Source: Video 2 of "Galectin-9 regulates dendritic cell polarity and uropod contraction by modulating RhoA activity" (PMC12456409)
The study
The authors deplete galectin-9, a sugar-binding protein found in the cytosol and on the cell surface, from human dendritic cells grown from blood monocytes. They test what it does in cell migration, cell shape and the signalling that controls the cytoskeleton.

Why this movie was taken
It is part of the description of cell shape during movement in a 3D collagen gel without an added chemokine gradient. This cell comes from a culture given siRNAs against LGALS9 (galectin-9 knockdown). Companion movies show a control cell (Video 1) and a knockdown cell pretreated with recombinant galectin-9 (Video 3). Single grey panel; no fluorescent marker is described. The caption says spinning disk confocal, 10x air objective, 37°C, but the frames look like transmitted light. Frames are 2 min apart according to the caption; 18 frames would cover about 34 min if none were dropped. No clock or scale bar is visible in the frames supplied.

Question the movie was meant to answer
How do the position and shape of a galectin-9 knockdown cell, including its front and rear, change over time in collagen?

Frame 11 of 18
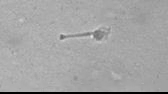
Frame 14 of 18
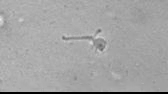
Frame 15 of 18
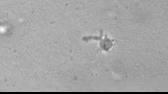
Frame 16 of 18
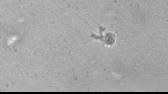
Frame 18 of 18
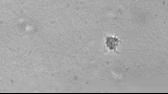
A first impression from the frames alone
The branch tip acts as a second anchor, born at the front, and the body swings around it. Seen: from about frame 13 to frame 17 the branch tip stays within a small fraction of a body diameter of one place, close to where the upper front tuft stood in frames 9-12. Meanwhile the body moves sideways, then forward, then back toward the branch side, at a roughly constant distance of about one body diameter from that tip. When the branch is gone in frame 18, the body has moved off in a new direction. Inference: after the rear first released, progress may have been limited by a tether at a former front process rather than by the tail. The notes treat the branch as a late-retracting leftover. A pivot would explain both the sideways detour and the poor net advance after 16 min.

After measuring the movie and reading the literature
Side arm lingers while the cell moves past
In one dendritic cell lacking galectin-9, a side arm near the cell's former front stayed almost still for five frames while the body moved partly round it, but whether the arm held or steered the cell was not tested and one control cell also kept an arm in place.

Whether the arm carries load cannot be tested in this movie, and the available tests do not establish a pivot. What can be said rests on one knockdown cell, one control and one rescued cell.

The arm is real. Beside the tail neck, from frame 13 to 17, it stands above background, and in frame 18 it is gone; the field does not drift. Hand-read tips stay within 4 px, a third of a body, while the body moves 13 px net. The body goes down and outward, right, then back up. Three trackings agree that it turns about 66-89 degrees around the tip. The first reader's description is therefore largely right. Its front origin is inferred: only the frame 12 tuft lies within 4 px, and the frame 12-13 change is unresolved.

The pivot is weaker. The radius runs from about 10 to 16 px in the hand and disc trackings, the first step is mostly outward, and 6-11% of nearby points fit as well. Chance walks match in 0.3-4% of runs, for a pivot chosen afterwards. The arm shortens, so it is no fixed rod. In favour of tension, the path from tip to body straightens in frames 15-17, and after the arm goes the body steps away from it, faster than in the step before. Against a brake, by hand and by disc the largest steps from frame 13 came with the arm attached; segmentation puts the largest after its loss. Progress had already failed in frames 10-12, while the tail released and before the arm was separate.

A stationary arm occurs in 2 of 3 cells, a near-constant-radius swing in 1 of 3. In the control, frames 10-13, a tip holds within about 1 px while the body moves 23 px, but the distance grows to 28 px and that arm becomes the tail. In the rescued cell the side arm shifts and goes. No galectin-9 effect follows.

Fig 5A prints this cell, arm faintly visible at 50 min; the passages and figures viewed do not discuss it. The frame interval conflicts between figure and caption.

Late retraction of a side process is most likely (65%), a load-bearing anchor less so (18%). Kopf 2020 already shows dendritic cells entangled by unretracted protrusions when Lfc/GEF-H1 is lost. What remains is a single descriptive case. Fibre imaging or cutting the arm would decide.

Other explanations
Load-bearing second anchor that the body swings around (about 18%; 1 of 3 cells shows a swing). FOR: steps in frames 14-17 mainly tangential; tip-to-body distance over path rises from 0.6-0.7 (frames 13-14) to about 0.9 (15-17), calculated; after the arm goes, the body moves away from it and faster than in the step before (4.1 after 2.1 px by hand; about 5.6 after 1.9 by disc). AGAINST: radius changes by about a third or more; other pivots fit as well; no swing in 2 other movies; by hand and by disc the largest steps from frame 13 on occur with the arm attached. Segmentation disagrees (largest of these steps, 7.5 px, after loss), though it is biased by the arm disappearing. Decisive tests, fibre imaging and cutting the arm, cannot be run on this file.
Body guided by gel pores or an obstacle, the arm only marking the old path (about 12%). FOR: collagen is invisible, and arm, tail and body follow different lines. AGAINST: nothing measured separates it.
Projection or tracking artefact (about 5%). FOR: 168x94 px compressed frames, one plane, possible rotation in z. AGAINST: no drift, arm above noise in five frames, three body trackings agree on the turn.
Poor net advance (18 px in frames 9-18, 51 px in 1-9) starts in frames 10-12, with the body stalling and slipping back as the tail releases, before the arm is separate.

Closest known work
Nearest: PMC7265309 (Kopf 2020), opened, passages read. Same: dendritic cells extend several protrusions and must retract the losers; loss of the RhoA exchange factor Lfc (GEF-H1, the pathway named in this paper) or ROCK inhibition leaves lateral protrusions, and cells entangle and pass junctions slowly; Lfc-null cells are longer in collagen. Differs: mouse cells, competing protrusions seen mainly in microchannels with CCL19, no galectin-9. What is left as new: one galectin-9 knockdown cell in collagen whose body moves partly round a stationary side-arm tip, as description only.
PMC4848558 (Bzymek 2016), opened, passages read. Same: cites Rho-deficient macrophages with branched shapes and long tails; images monocytes in collagen. Differs: no galectin-9; no body pivot in the passages read.
PMC10150694, not opened, abstract opening: competing fronts in neutrophil-like cells at bifurcations. PMC3808352, not opened, abstract opening: filamin-A, RhoA and neutrophil uropod retraction; rear only.

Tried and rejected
Drift: none above about 0.15 px. Automatic topmost-pixel tip: fails in frame 13 on a stray speck, so tips are hand-read. Threshold body: merges arm and halo, diameter 22-28 px against 13, so repeated with a matched disc, which gives a less constant radius than the hand track. Arc test: other pivots and chance walks do not single out the tip. Release test: step away from the tip supports a tether, but is one step. Constant-radius test in the control: came out against (12.7 to 27.9 px). Video 3: no match. Three searches on pivoting or tethered bodies gave no direct match; word-matched abstracts, so weak evidence of absence.

